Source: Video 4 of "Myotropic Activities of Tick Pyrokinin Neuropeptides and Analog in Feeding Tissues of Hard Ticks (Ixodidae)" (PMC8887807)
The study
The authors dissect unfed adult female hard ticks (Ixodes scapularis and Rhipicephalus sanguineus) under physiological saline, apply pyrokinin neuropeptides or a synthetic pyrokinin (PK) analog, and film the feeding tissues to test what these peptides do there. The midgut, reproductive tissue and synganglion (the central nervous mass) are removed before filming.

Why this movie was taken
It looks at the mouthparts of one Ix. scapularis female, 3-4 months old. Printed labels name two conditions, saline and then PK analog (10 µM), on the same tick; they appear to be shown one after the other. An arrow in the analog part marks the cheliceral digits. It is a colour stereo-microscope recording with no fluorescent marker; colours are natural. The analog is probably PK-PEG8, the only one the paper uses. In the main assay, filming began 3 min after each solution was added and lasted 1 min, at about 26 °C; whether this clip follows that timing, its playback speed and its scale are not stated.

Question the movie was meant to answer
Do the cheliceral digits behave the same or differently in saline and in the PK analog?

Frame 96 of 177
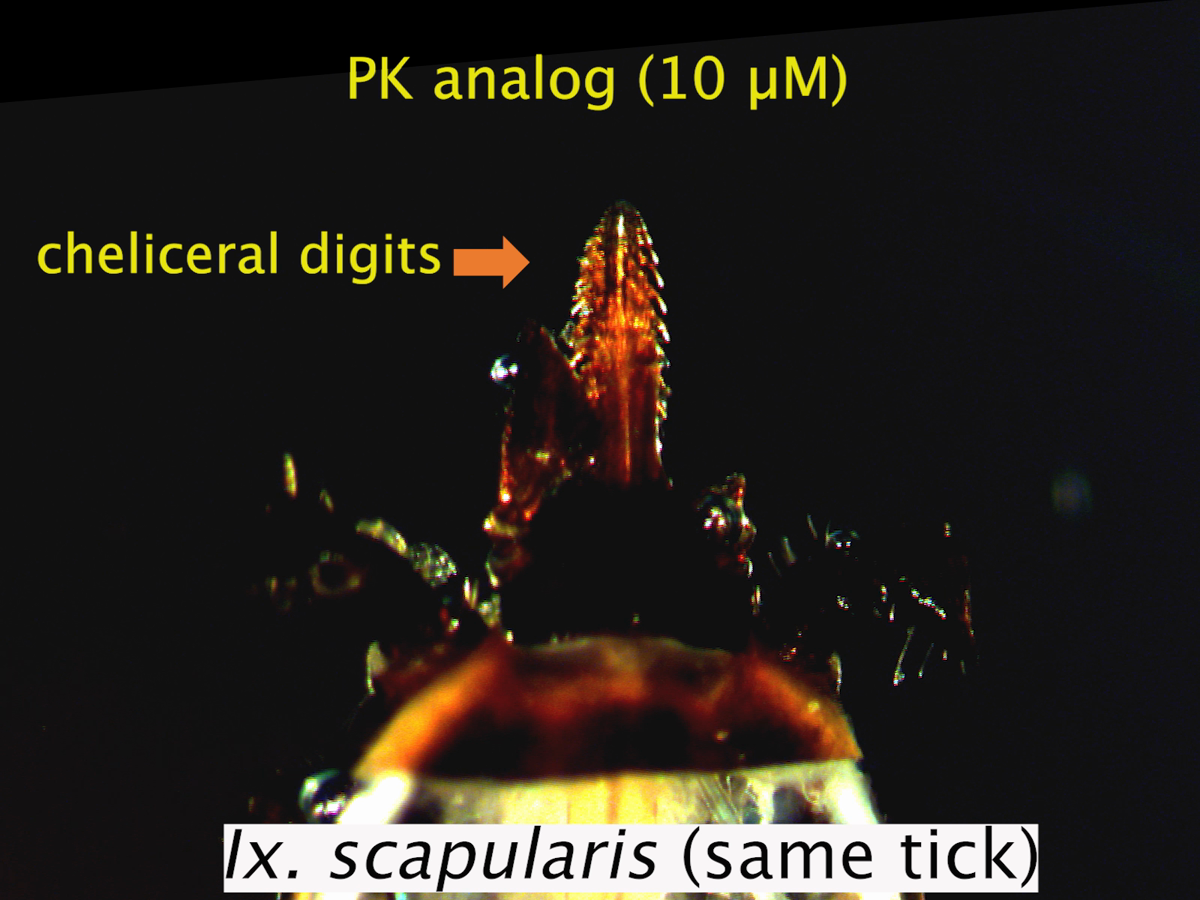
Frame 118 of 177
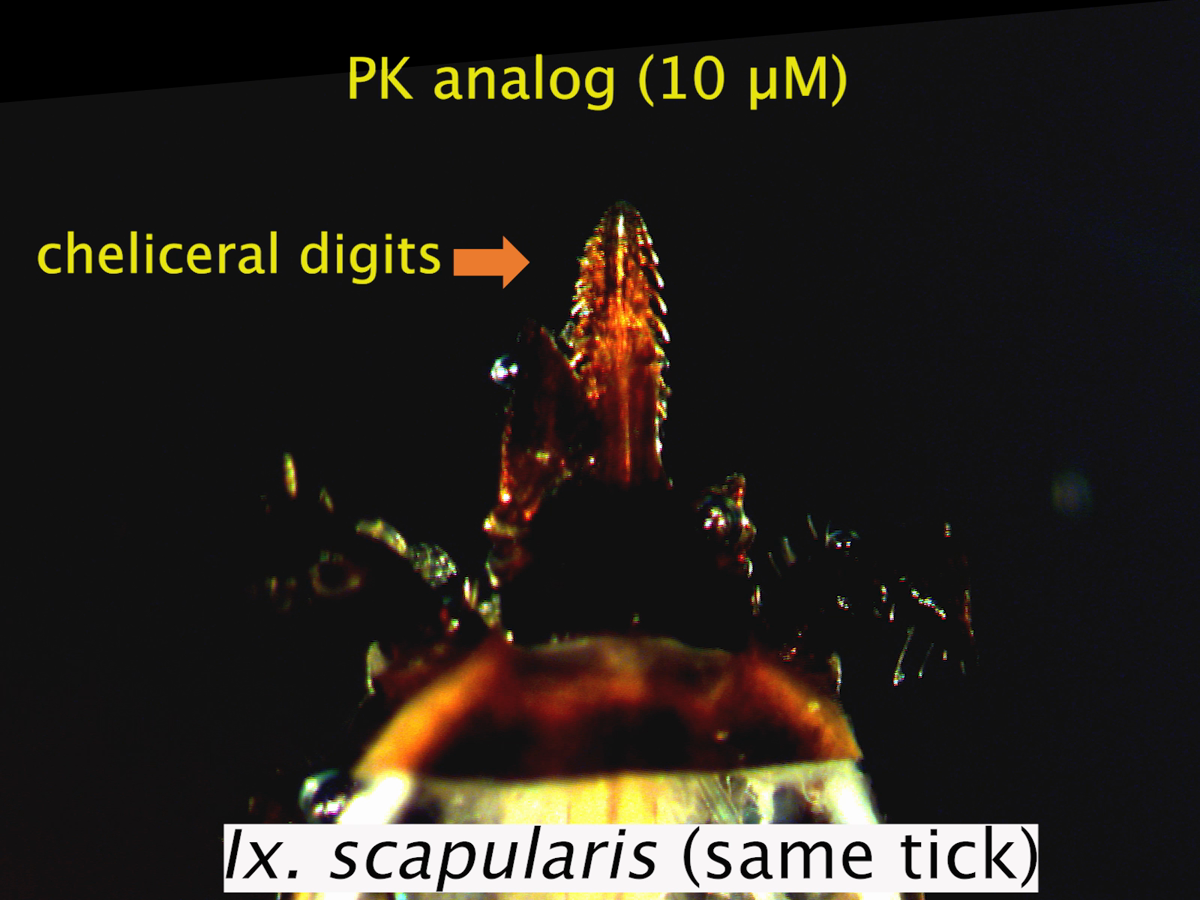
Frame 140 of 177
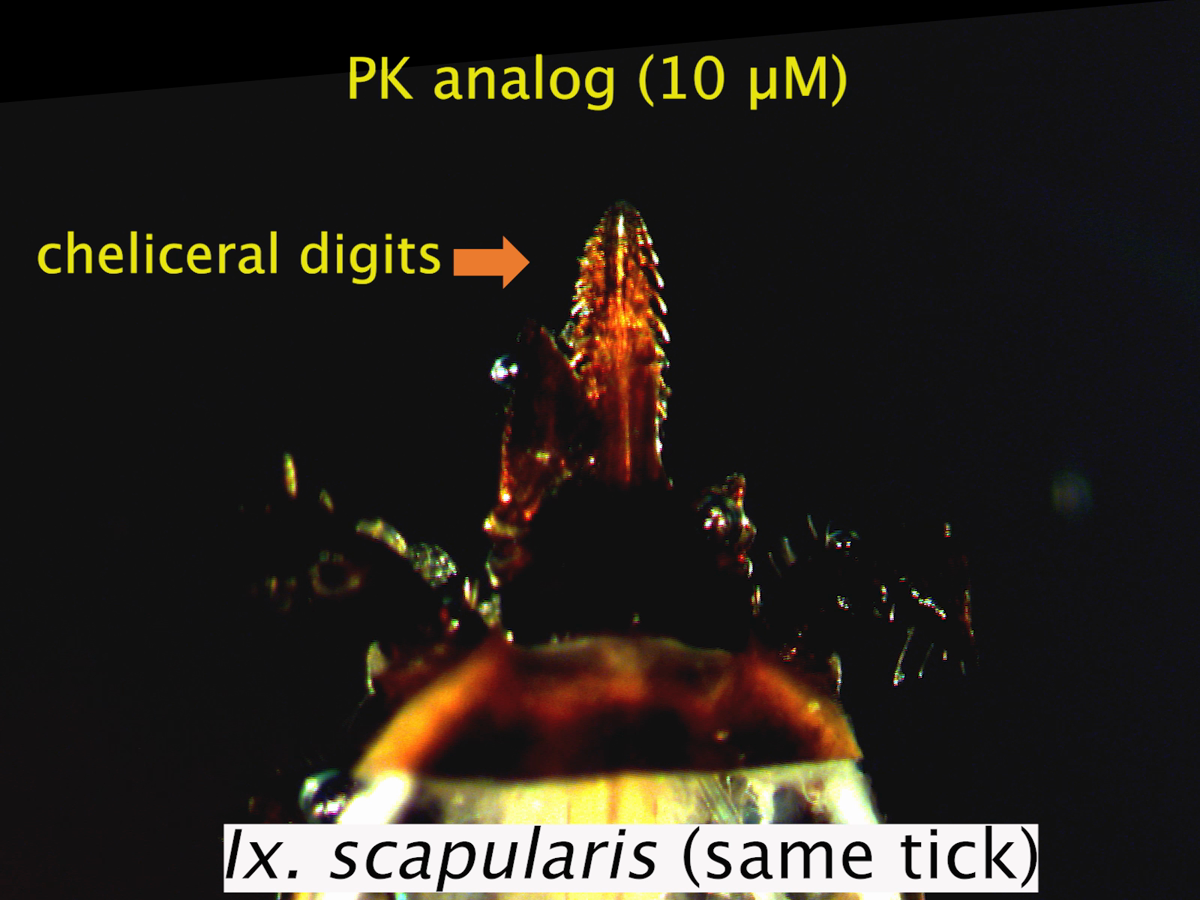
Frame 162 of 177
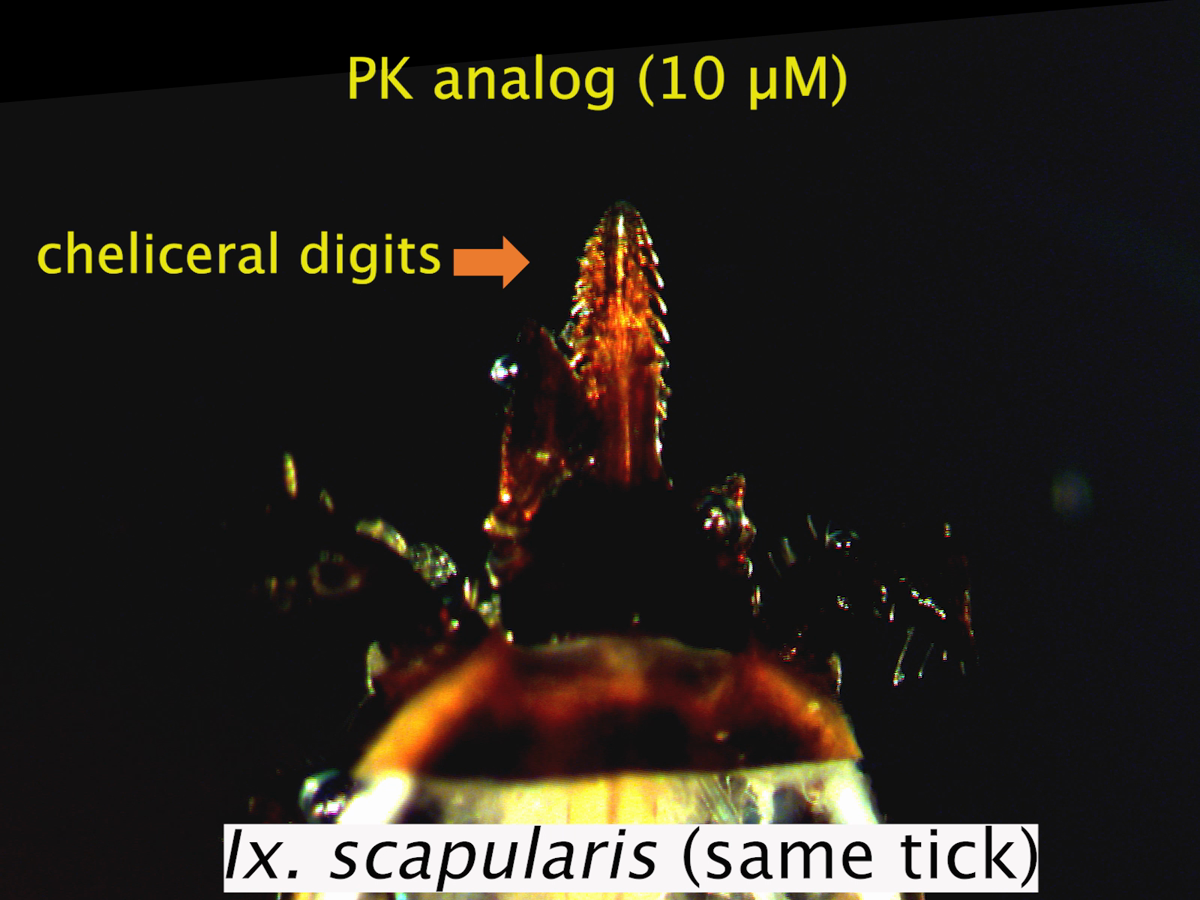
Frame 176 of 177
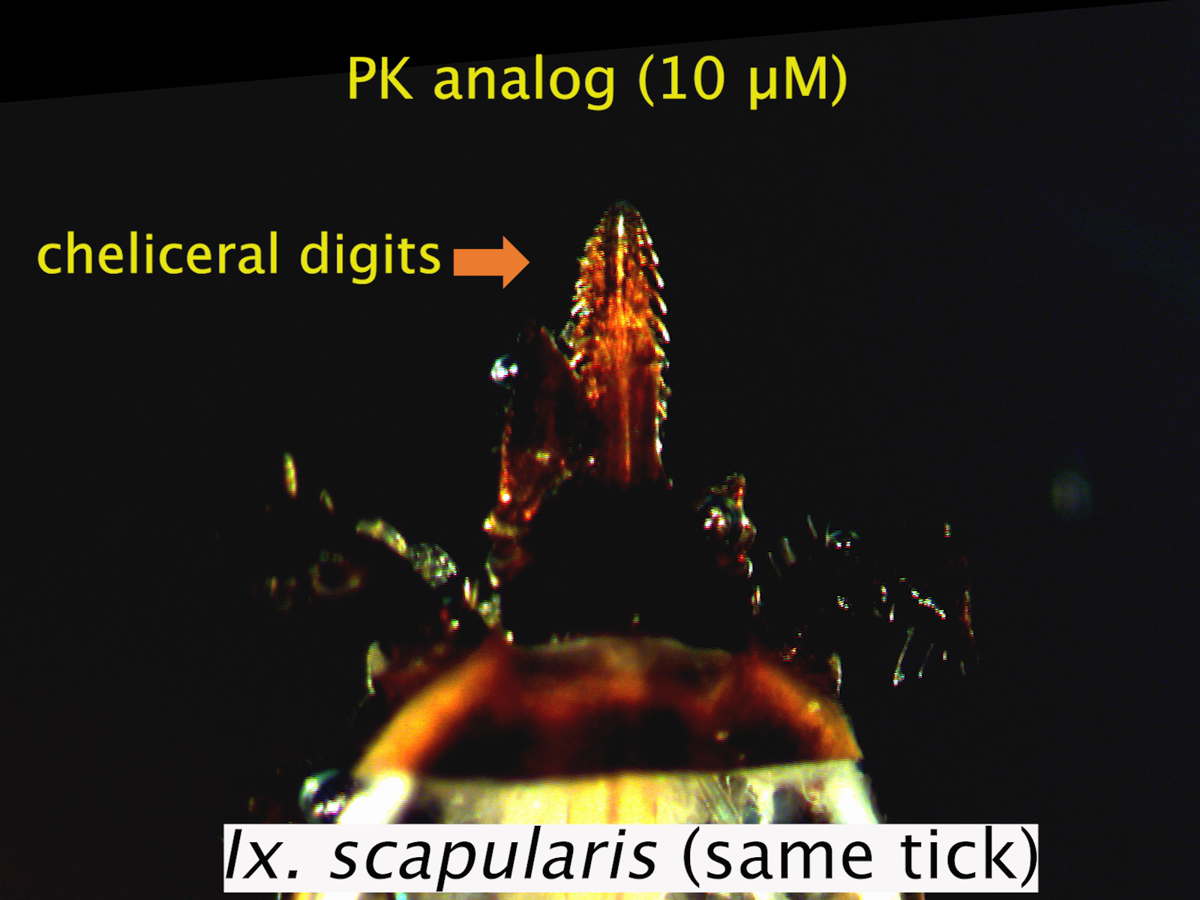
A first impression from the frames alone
Only one of the two cheliceral digits beats in the PK analog. Seen: in frame-by-frame viewing one digit makes about 19 outward strokes in the analog, while its partner, the midline and the palp do not join in. No stroke was seen in 53 saline frames. Established: in feeding ticks both digits work laterally to cut skin. Inference: both chelicerae share the bath, so a receptor-driven effect would be expected on both sides. Activity on one side suggests that each digit's muscle, or its nerve stump, can be driven independently once the synganglion no longer pairs them, or that access or viability differs between sides. The strokes are small, and glare or focus could hide a weaker stroke on the quiet side.

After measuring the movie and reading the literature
Drug makes one tick jaw tip beat visibly
In one dissected deer tick with its central nervous mass removed, a drug that mimics a natural peptide made one of the two cutting jaw tips beat 19 times while its partner made no stroke in step or of similar size, although a much smaller movement on the quiet side cannot be ruled out.

What cannot be tested comes first. There is one Ix. scapularis tick, no washout, no scrambled peptide on the digits and no challenge of the quiet side, so cause and mechanism are untested.

A tick cuts skin with two cheliceral digits. The source paper says a pyrokinin analog makes them move after the central nervous mass is removed. In this tick the movement is visibly one-sided. The digit on the side without the palp makes 19 outward strokes in 103 analog frames, about 5.3 frames apart, and none in 53 saline frames, where about ten would be expected. Motion fills a sharply bounded, digit-shaped patch. On the other side, flow in step with the strokes is 0.01 px against 0.71 px, and the locked brightness change sits at the shuffled limit. The tip and palp stay still, so camera or focus artefact is unlikely.

How quiet is the quiet side? Digit-shaped motion injected there is recovered at 0.2 px if its rhythm is known, but stands out blindly only near 0.7 px. The left area also carries a small, local fluctuation near its inner edge, stronger than in saline, which follows neither the right digit nor the tip or palp. A smaller left movement is therefore possible. The claim is narrowed to no stroke in step with the right digit or of its size.

The first account was wrong about the midline. It brightens 13 times at the base of the mouthparts in the analog, about seven frames apart, and not in saline. It shows no sideways shift and no link to the digit at any lag tested. Food canal or pharynx movement is a guess.

One-sidedness does not repeat: 0 of 1 other movie that resolves digits. In R. sanguineus both tips move in peptide. They are weakly coupled, and the coupling survives removal of repeated frames and sway, just above chance (0.23 against 0.217). That counts against full independence there.

The simplest account is local drive of separate cheliceral muscles, with one side in this preparation damaged, poorly reached or below threshold. Palp loss alone does not explain it, since the palp is missing on the beating side. Muscle and nerve stump cannot be told apart, and nothing here shows that the brain normally pairs the digits.

The paper reports digit movement in words only. Figures 2, 3 and 5 count pharynx-esophagus contractions, and the supplement is a video list. Separate chelicerae with their own muscles are known anatomy. What is left as new is the one-sided count and the unlinked midline pulse in one tick. The key chelicera-movement study could not be opened.

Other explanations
1. Quiet side damaged, blocked or not reached by drug. For: manual dissection and pinning, other species moves both. Against: the missing palp is on the beating side, so palp damage alone does not explain it. Untested; about 50%, compatible with independent drive.
2. Left digit also beats but smaller, out of plane or hidden. For: local unexplained left component, SD above saline, inner-edge spot; blind detection only reaches about 0.7 px. Against: similar texture, left flow 0.01 px in step with right, locked change at the shuffled limit; a stroke of the right's size would have shown. About 30%.
3. The midline pulse is the left chelicera's own rhythm. For: analog only; weak left-shaft change. Against: no lateral shift, right shaft and palp also change slightly, left component follows it at only r 0.25; food canal or pharynx movement fits as well. About 12%.
4. Passive pushing by pharynx or fluid. Against: different period, no link at any lag tested. About 7%.
5. Camera, focus or compression. Against: tip, palp and hypostome do not move with the stroke. Below 2%.
6. Stroke unrelated to the drug (time after dissection, solution exchange). For: one tick, no washout or scrambled control on digits, short saline clip. Against: 0 strokes in saline. About 10%.

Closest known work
Nearest opened: PMC8887807, the source: same movie, reports analog-induced digit movement in words. Left as new: in this one tick the visible strokes are on one side, 19 of them, with an unlinked midline pulse. PMC6957509 (opened at passages): Ixodes ricinus anatomy, paired chelicerae with muscular bases, retractor muscles, periodic labrum and pharyngeal valve movement; no drug, no one-sided beating. PMC9272880 (opened at passages): pyrokinin receptor silencing affects feeding and reproduction in R. microplus; nothing on sides. PMC11091117 (listing only): tick kinin and midgut peristalsis. Richter et al. 2013, cited by the source, was not found in the open collection; from memory it describes the two chelicerae moving in alternation in intact ticks, an unchecked lead that would make separate movement already known.

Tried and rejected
Whole-patch template tracking: locks on fixed hypostome teeth, gave 0.2 px for visible strokes, so its recovery of shifted whole patches is not used as sensitivity; replaced by digit-shaped injection. Two scripts failed. Video_3 left-right r = 0.98 was shared drift; shaft-edge r = -0.86 is sway and was regressed out. My first reading of 'no common clock' in R. sanguineus was dropped: weak coupling survives. Raw left first component was drift, but after high-pass a small local component remains unexplained. No per-minute rates: playback speed unknown, about a fifth of frames repeat, aliasing possible.

